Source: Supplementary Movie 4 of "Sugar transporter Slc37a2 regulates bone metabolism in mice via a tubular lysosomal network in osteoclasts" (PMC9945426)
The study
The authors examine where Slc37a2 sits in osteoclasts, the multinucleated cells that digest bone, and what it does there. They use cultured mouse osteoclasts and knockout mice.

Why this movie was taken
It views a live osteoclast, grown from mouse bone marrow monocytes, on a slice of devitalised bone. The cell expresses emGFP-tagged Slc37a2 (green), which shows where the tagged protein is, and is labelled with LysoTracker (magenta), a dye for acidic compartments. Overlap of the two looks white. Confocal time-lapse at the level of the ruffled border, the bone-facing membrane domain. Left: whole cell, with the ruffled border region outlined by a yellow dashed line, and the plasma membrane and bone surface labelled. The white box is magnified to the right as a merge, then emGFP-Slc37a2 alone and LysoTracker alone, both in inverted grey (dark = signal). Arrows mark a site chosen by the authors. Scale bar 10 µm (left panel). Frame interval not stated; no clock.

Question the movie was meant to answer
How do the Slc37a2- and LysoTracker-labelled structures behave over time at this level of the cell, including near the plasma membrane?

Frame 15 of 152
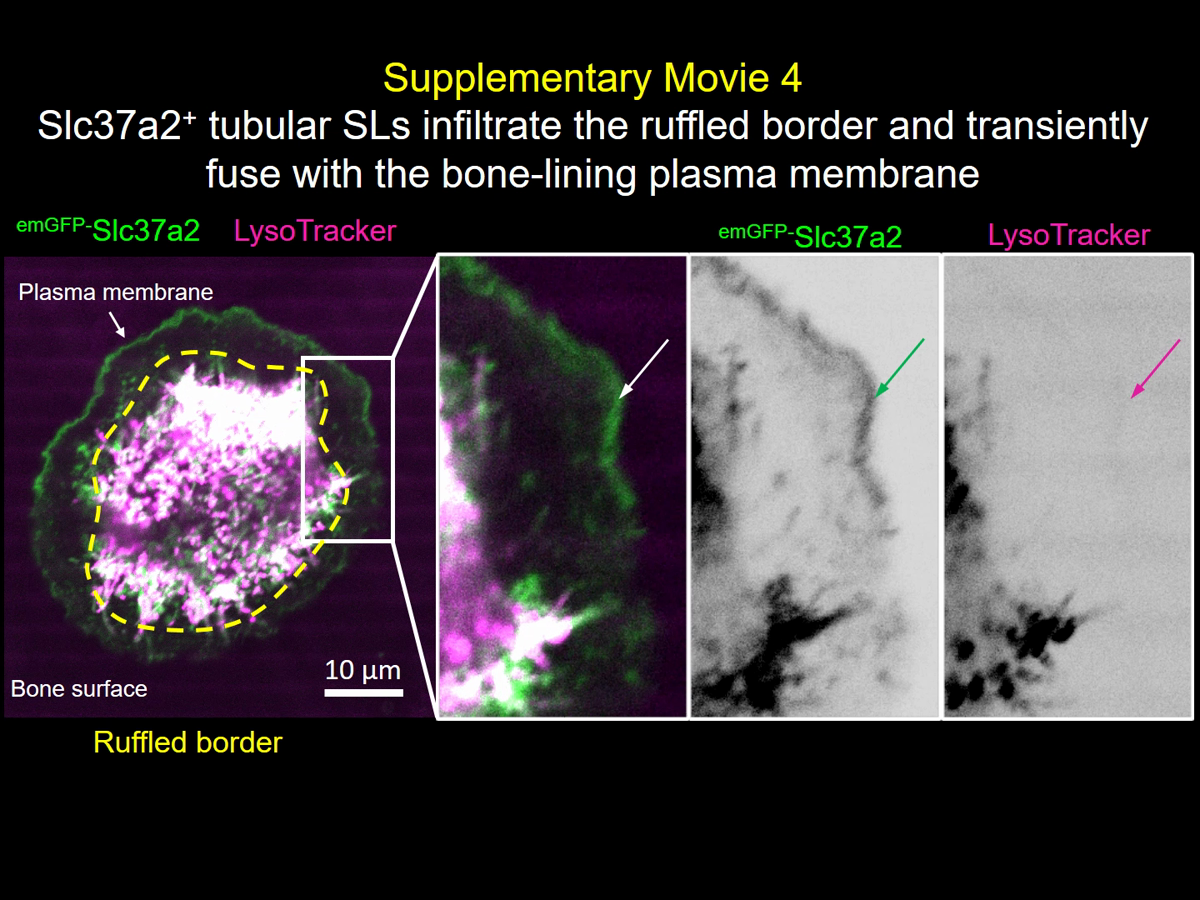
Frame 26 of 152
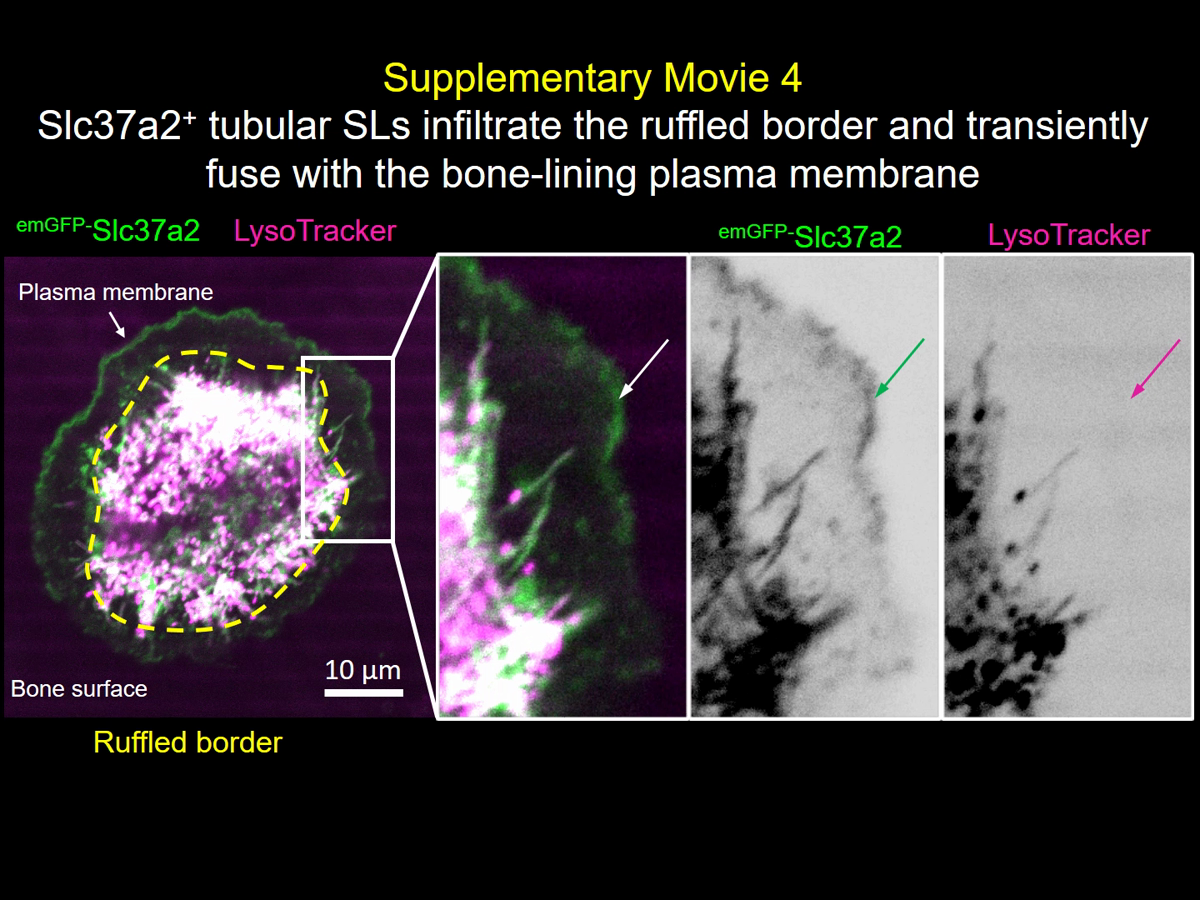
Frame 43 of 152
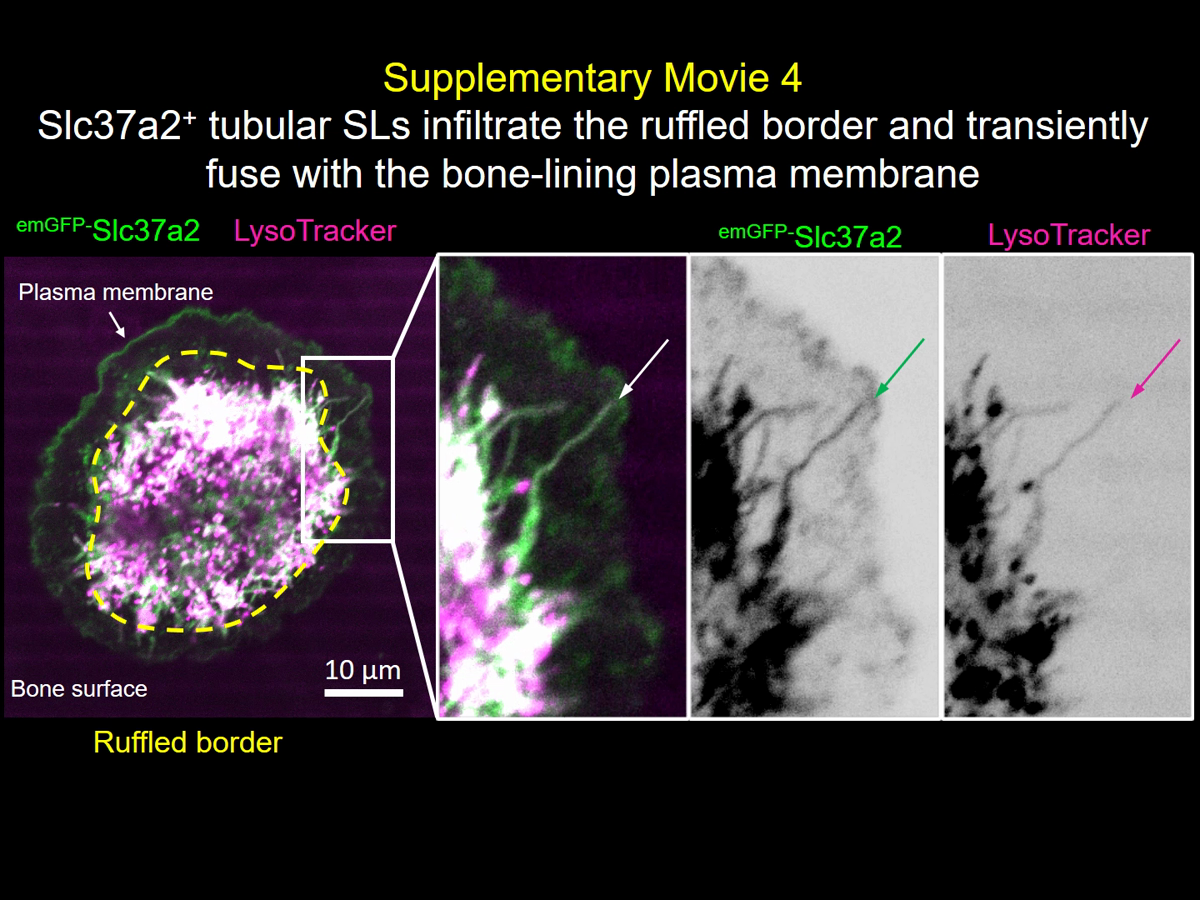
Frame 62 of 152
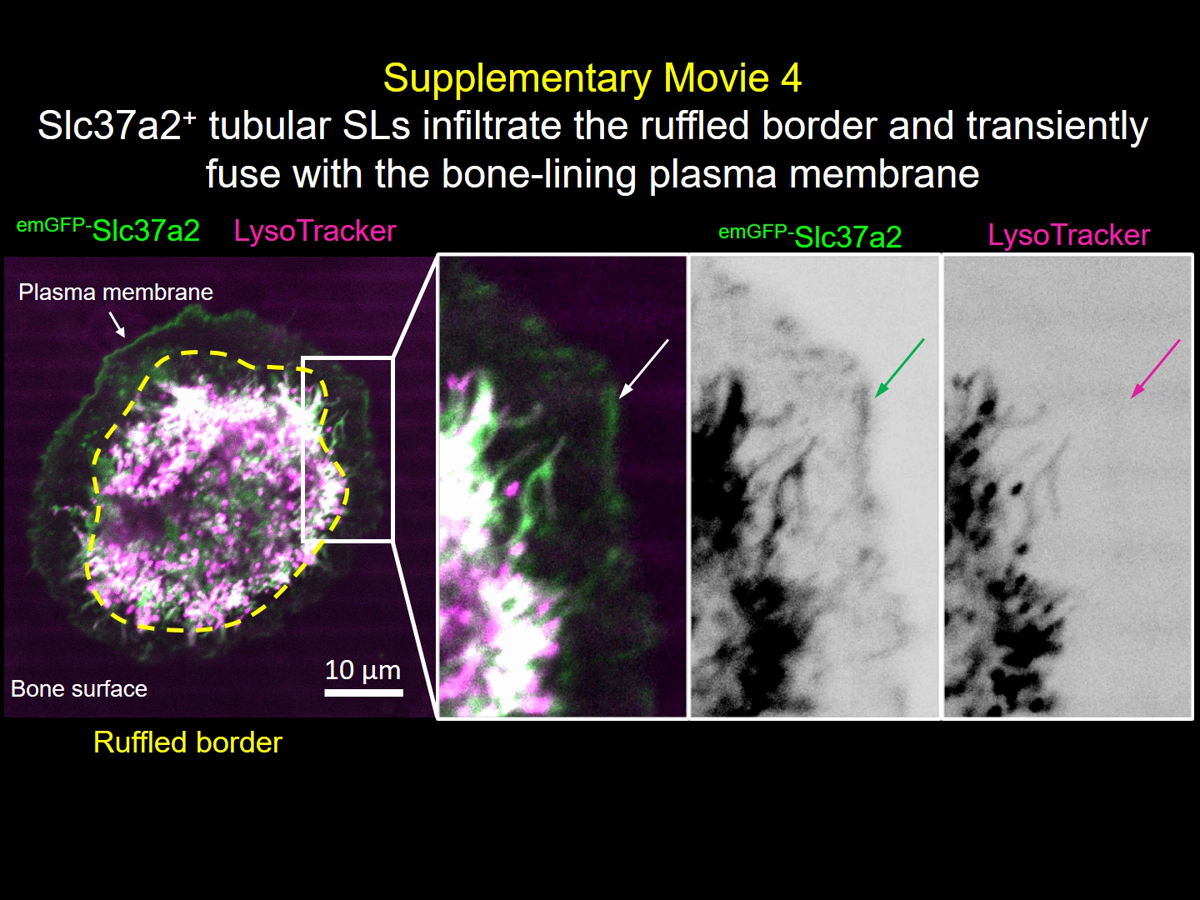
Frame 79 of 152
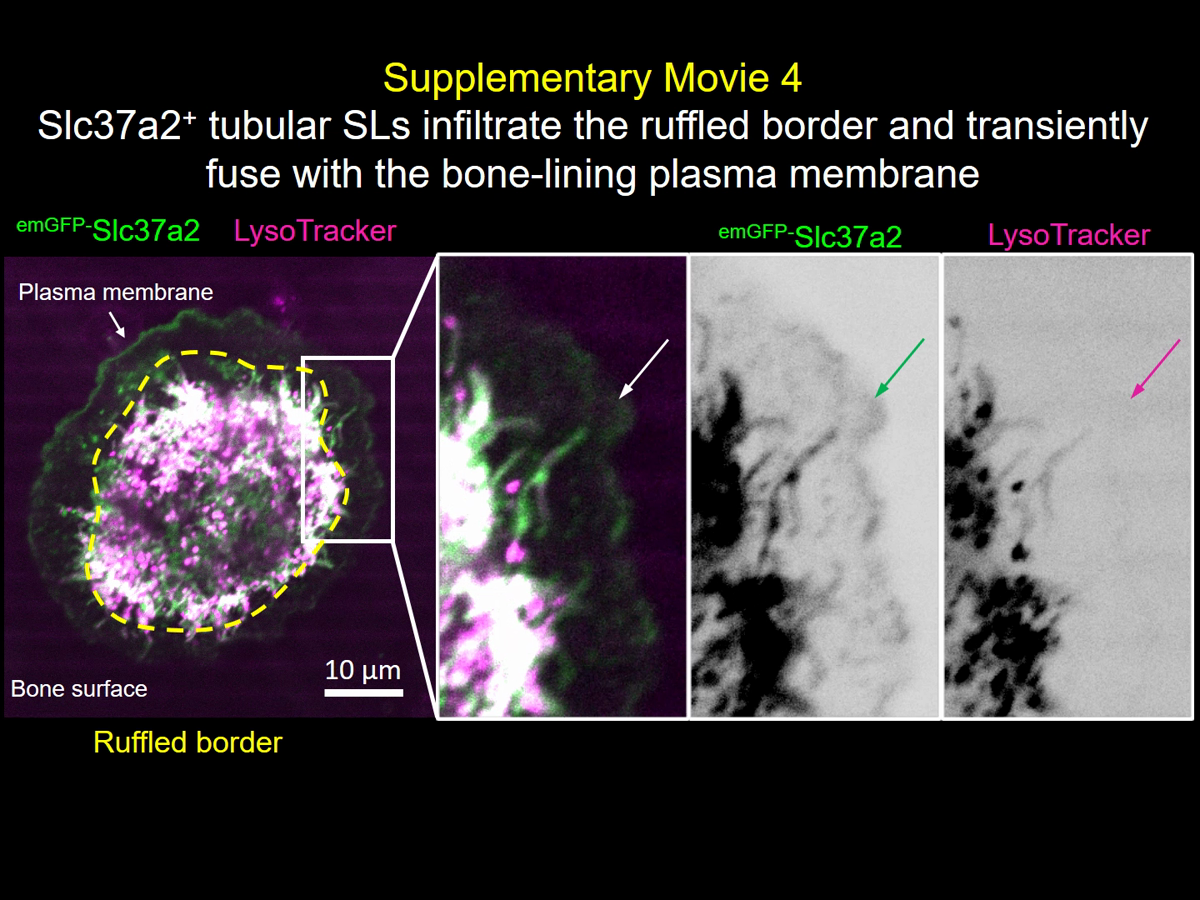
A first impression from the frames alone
A tubule docks, holds and recoils with its LysoTracker label still present. Seen: the tip hooks just short of the edge (frame 38), reaches it by frame 43, bends along it while holding (49-56), then is about 2 µm back by frame 60. Faint dye is present before, during and just after contact. Inference: the tubule behaved as if held under tension by a tether, dock or narrow fusion neck that gave way. This fits tethering or brief size-limited fusion better than full collapse. Contact alone does not prove the fusion stated in the movie title.

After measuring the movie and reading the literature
Lysosome tubule nears cell edge, then withdraws
In one filmed bone-digesting cell, one thin acidic tubule comes up to the cell edge, stays near it for about 45 seconds and pulls back with its acid dye still inside, an event the authors already plotted; the film shows neither a proven spring-like recoil nor a clear release of contents.

Two limits come first. This is one tubule in one cell, and no test of tension, motors, pore opening or true contact is possible from the movie. The same kind of event was found in 0 of 3 other movies opened, two of which were not testable.

Osteoclasts digest bone with enzymes carried in acidic secretory lysosomes. Here one such lysosome, drawn out as a tubule, reaches the cell edge and goes back. The first reader saw it dock, hold and recoil with its dye still present.

The sequence is real. Images are repeated two or three times in the file, and the paper's time stamps give 8.92 s between real images. The tip approaches, backs off and hooks, advances again, stays within about 1 um of the outer GFP edge from 142.7 to 187.3 s, then withdraws about 2.2 um over two intervals. The membrane band is broad and one plane is shown, so contact is unresolved.

The mechanical reading is open. Backward steps were 1.47 and 0.99 um; the same tip had advanced 1.37 and 1.49 um. It had shortened from 5.7 to 4.8 um before the large step. A neighbouring tubule that never came near the edge also extended and then paused for about 36 s, so a pause needs no dock. Against this, the neighbour slid back only 0.5 um or less per interval where it could be tracked, so the large withdrawal may be special to the edge. A hooked tip in Movie 1 lay short of the drawn cell outline and later broke.

The dye persists: 19-23 before, 15-18 late in contact, 22 after. That argues against full collapse. The dip falls on the images labelled fusion, but a neighbour varied as much. With the tubule masked, no bright spots stood out between tip and edge (z 1.2 or less). Mean signal rose slightly at 169.5 s (z 2.1), but also after withdrawal (z 1.5). Only spots nearly as bright as the tubule would be found reliably, so faint release is not excluded.

As the tubule withdrew, a 2.7 um side branch appeared within one interval. It is visible, unremarked, in Fig. 4e, and is a single coincidence.

The event is already in the text and Fig. 4e,f, and a reviewer had objected that fusion was not evident. Fig. 3 and Supplementary Fig. 4 show the network but no further contact event. My judgement: a published event, most simply reversible tubule transport (about 58%), with tether release (22%) or brief fusion (14%) neither shown nor excluded.

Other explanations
(1) Dock or tether under tension that gives way (first reader), about 22%. For: the stay ends in the largest backward step, and the 1 non-contact neighbour shows none like it. Against: equally large forward steps, gradual shortening beforehand, a tip bent along the edge, and a pause without contact in the neighbour. An 8.92 s interval cannot resolve elastic recoil; laser cutting is the needed test and cannot be run here. The response letter itself says 'contact/tethering'.
(2) Brief size-limited fusion (the authors), about 14%. For: a 15-25% dip in distal dye at images labelled fusion; slightly raised mean signal between tip and edge at f51 (z 2.1) and f54 (z 1.3); partial lysosomal fusion is known (PMC439782). Against: z 1.5 also at f65, after withdrawal; bright-spot z 1.2 or less at f43-57; bands of 6-9 grey levels outside the cell cross these rows; the neighbour's dye varied 17-27; no GFP step at the edge. The spot test is weak: 92% of injected spots found at peak 20, 60% at 15, 7% at 10. LysoTracker reports acidity, not cargo, so a flickering pore is not excluded.
(3) Full collapse fusion, under 2%: tubule and dye persist.
(4) Focus or z-movement rather than withdrawal, about 4%. For: the neighbour shortened over roughly the same period, so a shared shift is possible. Against: sharp tip at two intermediate lengths and no field-wide jump. True contact in z is untested under every reading.

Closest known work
Nearest: PMC9945426 (source; opened in passages), same cell, event and sequence; it concludes transient fusion, which I find not established from this movie.
PMC439782 (opened in passages): most lysosomes in wild-type fibroblasts release only part of their content and keep membrane protein. Same idea of limited fusion; differs in globular lysosomes, TIRF and dextran cargo with release shown.
PMC12459091 (opened in passages): lysosomal tubules elongate and retract through opposing JIP4 and RILPL1-dynein/dynactin forces. Same extension and retraction; differs in damaged lysosomes, other cells and no plasma-membrane contact.
Chow et al., Nature 2002 (cited by the source): not found in my searches, not opened.
PMC11188082: search result only.
Left as new: only the coincident side branch, 1 event.

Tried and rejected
A first released-dye search gave p99 z up to 5.6, but its area included part of the tubule tip; masked, it fell to 1.2 or less. GFP transfer to the edge: no step, and the edge fades throughout. A hook as a sign of docking: rejected, since a hooked tip in Movie 1B lies short of the drawn cell outline. Distal dye dip as proof of release: not safe, as a neighbour's contrast varied 17-27. A pause as proof of docking: weakened, since the non-contact neighbour paused too. The claim that the withdrawal is wholly ordinary was narrowed, because that neighbour had no comparable backward step. Movie 3 'fusion events' were too crowded to follow tips. Movies 2 and 6 were not opened.

